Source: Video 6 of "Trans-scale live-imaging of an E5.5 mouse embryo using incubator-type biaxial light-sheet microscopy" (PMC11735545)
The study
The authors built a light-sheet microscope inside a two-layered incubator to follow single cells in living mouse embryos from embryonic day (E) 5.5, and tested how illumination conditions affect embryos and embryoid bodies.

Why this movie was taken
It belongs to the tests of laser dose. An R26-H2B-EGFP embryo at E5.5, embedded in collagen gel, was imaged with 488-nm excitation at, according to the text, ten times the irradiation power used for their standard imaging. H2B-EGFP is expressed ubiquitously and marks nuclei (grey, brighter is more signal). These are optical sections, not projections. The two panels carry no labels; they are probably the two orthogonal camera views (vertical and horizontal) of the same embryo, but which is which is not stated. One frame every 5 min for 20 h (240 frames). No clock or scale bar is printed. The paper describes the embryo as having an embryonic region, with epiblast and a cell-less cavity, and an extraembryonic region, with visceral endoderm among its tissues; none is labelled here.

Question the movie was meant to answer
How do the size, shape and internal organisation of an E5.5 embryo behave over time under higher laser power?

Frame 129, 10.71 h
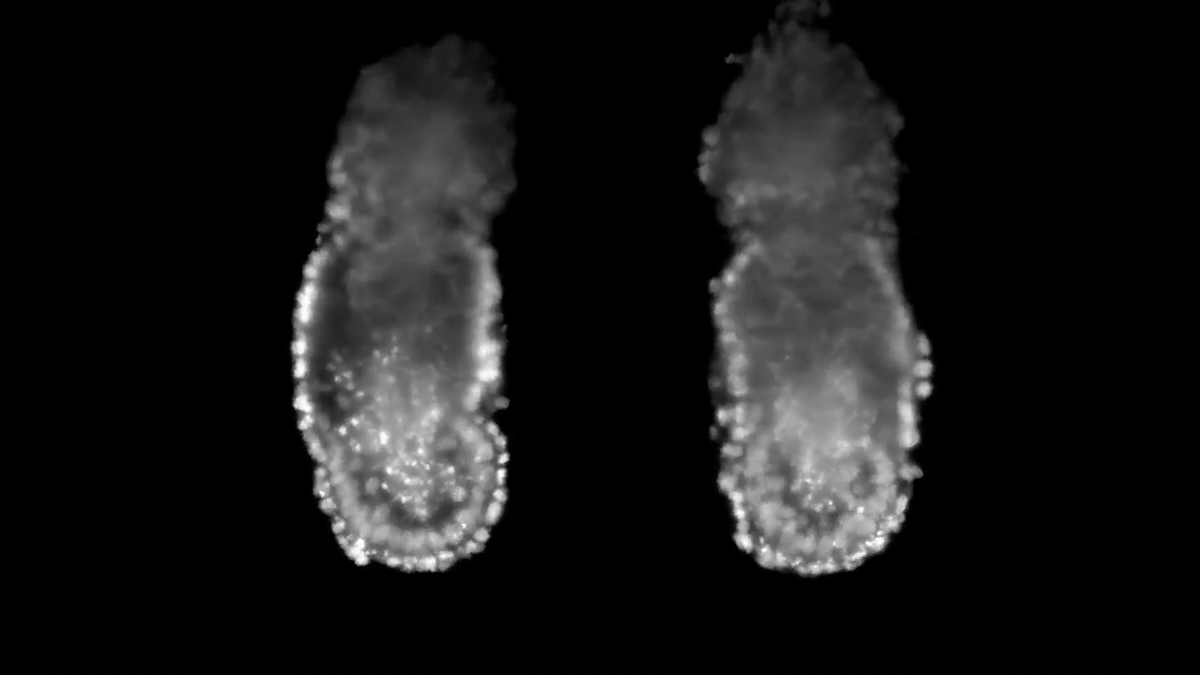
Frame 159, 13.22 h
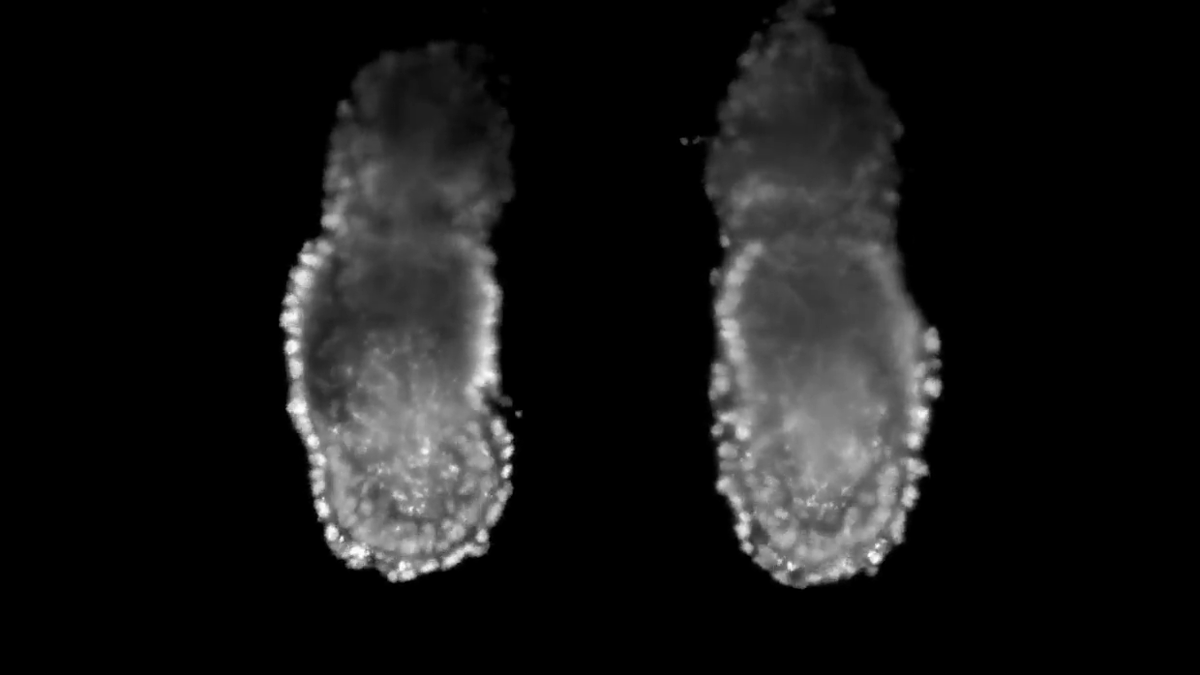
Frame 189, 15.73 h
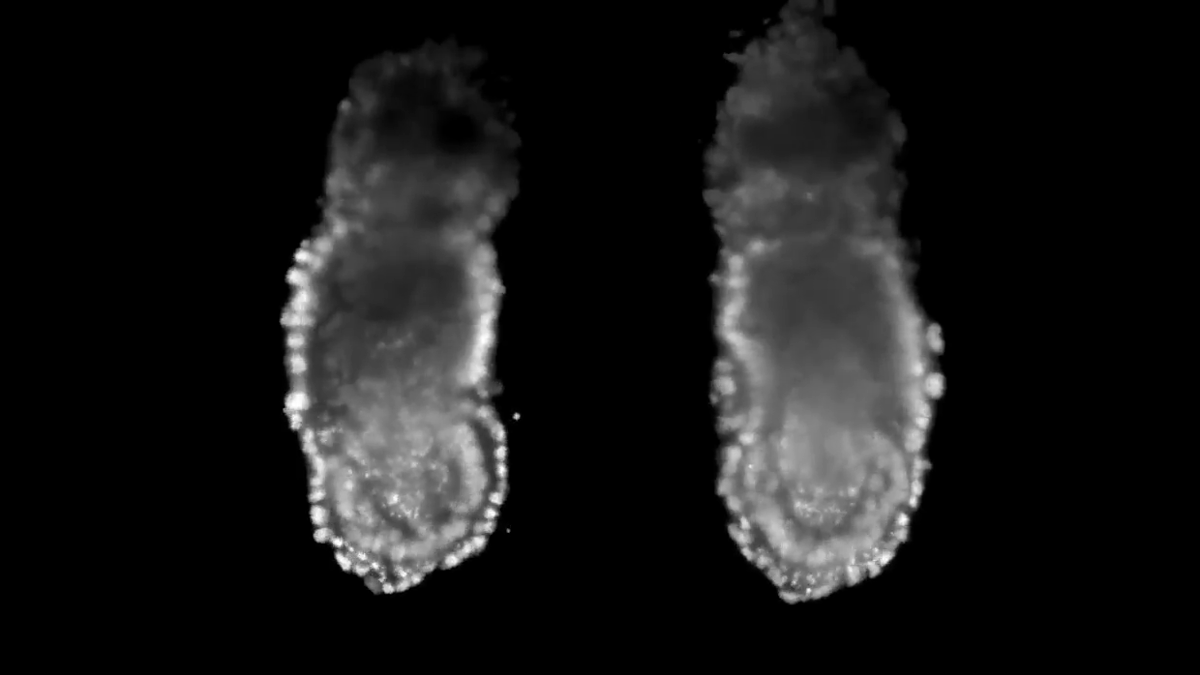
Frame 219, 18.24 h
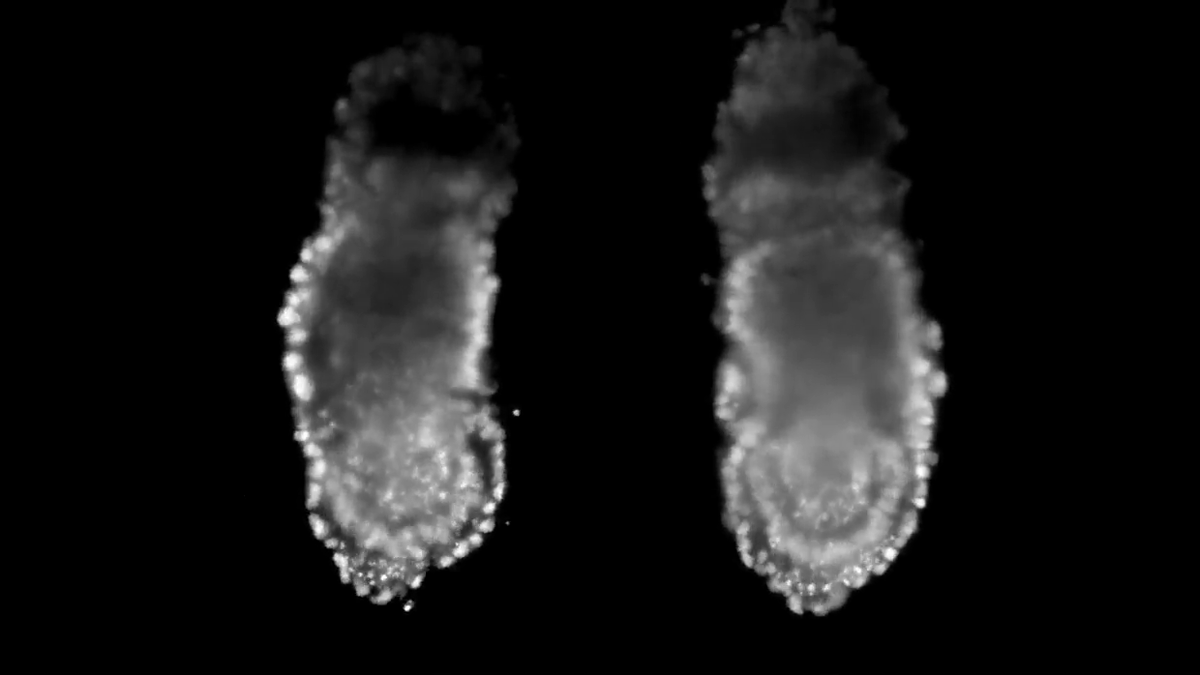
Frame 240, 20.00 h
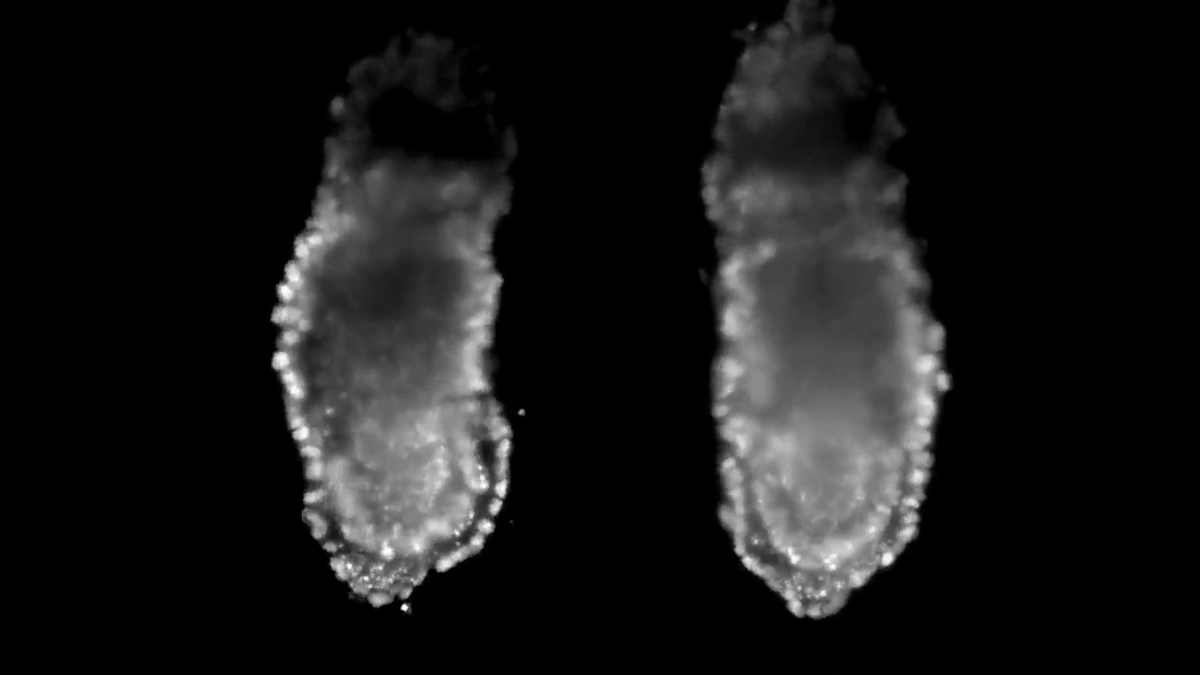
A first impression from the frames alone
Distal endoderm collects bright specks and thickens into a pointed tip. Seen: granular bright clumps gather in the distal endoderm from about 9.7 h, densest on one distal flank in the clearer view at 10.2-12.6 h. The region then thickens, fills with many fine specks and forms a pointed tip at 15.4-20 h in both views, while endoderm elsewhere remains a single row of smooth nuclei. The accumulation follows the peak of epiblast debris. Inference: local endoderm may be taking up dead epiblast chromatin, which its strongly endocytic character allows, and swelling with it. Alternatively, the distal endoderm cells themselves may be dying, or distal signalling cells may have failed to migrate and piled up. The restriction to the tip is unexplained.

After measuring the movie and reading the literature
Laser-damaged embryo's tip thickens and holds bright specks
In one mouse embryo hurt by strong laser light, the outer cell layer at the far tip later thickened into a point, with small bright DNA-label specks seen beneath its surface nuclei; where the specks came from is untested.

The central question, whether distal endoderm ate dead epiblast, cannot be answered here: the reporter marks every nucleus, there is no membrane or lineage label, no speck was followed across the epiblast, and there is one damaged embryo.

What is seen is solid as description. This embryo received ten-fold laser power, and the paper reports early epiblast debris in the cavity. Later, in both orthogonal views, the visceral endoderm at the distal tip becomes thick and pointed and contains many specks. Tip width falls from about 0.55 to 0.3 of the width higher up, from about 14 h. Video 5, probably the same embryo, shows the point. The low-dose E5.5 embryo keeps a rounded tip (0.45-0.57), and the low-dose E6.5 embryo looks rounded by eye.

The size of the speck increase is less certain. Strips following the outline give a rise beneath the surface row from about 2 to 25 per 100 px in the left view and 4 to 16-20 in the right. Those late values are inflated, because sampling lines converge at a sharp tip. A simple area fraction rises only from about 0.2 to 0.26-0.29 and 0.22-0.25. The right tip also had a high early count (13.4 at frame 41), left sides rose to 9.7, and the blurrier control view gave 8-12 from texture. Thus the tip is enriched late, not exclusively affected.

The specks lie mostly on the inner side of smooth outer nuclei (by eye). A granular flank cell is visible from about 6 h, earlier than stated. One tip cell dims, leaves the surface and condenses at frames 196-201, so endoderm death contributes at least something.

I give engulfed foreign chromatin 35%, fragmentation of endoderm itself 35%, and debris trapped between the layers 20%. Thickening has a known counterpart: in Rac1, FoxA2 and Nap1 mutants, unmigrated endoderm stacks into rows at the tip, and in Rac1 nulls the epiblast dies heavily. Uptake of dead cells by an outer embryonic epithelium is known from zebrafish and mouse trophectoderm.

The paper does not describe the event, and Fig 4C stops at 5 h. What remains new is a live view of specks gathering beneath distal endoderm nuclei after light damage, in one embryo. An epiblast-only histone colour with an endoderm membrane marker, in several embryos, would decide it.

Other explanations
1. Endoderm cells fragmenting in place (35%). For: 1 clear extruded condensing cell, granular flank cells from frame 74 that lead into the later clump. Against: the outer row remains continuous with smooth nuclei while specks multiply beneath it.
2. Debris trapped between epiblast and endoderm, not engulfed (20%). For: specks appear in the inner gap at frames 116-119 and dark spaces open later. No membrane label separates this from uptake.
3. Stalled distal signalling cells stacking. Accounts for thickening and place; a documented mutant phenotype. Does not by itself account for specks. No marker.
4. Section shift, focus or display artefact as the whole explanation (under 5%). Against: two views, gradual change, point also in the projection. Sampling geometry does inflate the late counts.

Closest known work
Nearest opened: PMC2914637 (passages). In Rac1, FoxA2 and Nap1 mutants, anterior visceral endoderm cells that fail to migrate stay at the distal tip in several rows at E6.5; Rac1 nulls have large-scale epiblast apoptosis with little in the endoderm. Same: thick distal endoderm with epiblast death. Differs: genetic cause, fixed stages, no specks in the passages read. Left as new: specks under distal endoderm nuclei after light damage, followed live, in one embryo.
PMC13522565 (passages; cites Hoijman 2021, not opened): zebrafish surface epithelium and mouse trophectoderm engulf apoptotic cells. Same: outer embryonic epithelium clearing dead cells. Differs: tissue and stage.
PMC8085119 (abstract only): apoptotic blastocyst cells are cleared by neighbours.
PMC5570896 (passages): raised p53-linked apoptosis in Fam208a mutants; no endoderm uptake in what I read.
PMC4790052 (passages) and PMC8481250 (passages): disturbed visceral endoderm without more cell death; differ.
Searches cover titles and abstracts only.

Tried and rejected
Area-based speck fraction: smaller effect than the strips, kept as the conservative number. Outline strips: useful for depth and timing, but biased upward at a sharp tip. First control script failed on thresholding, rerun in a check. No speck could be followed across the epiblast. The search on basement-membrane gaps could not be run. A geometry-corrected count was not run because the call limit was reached.

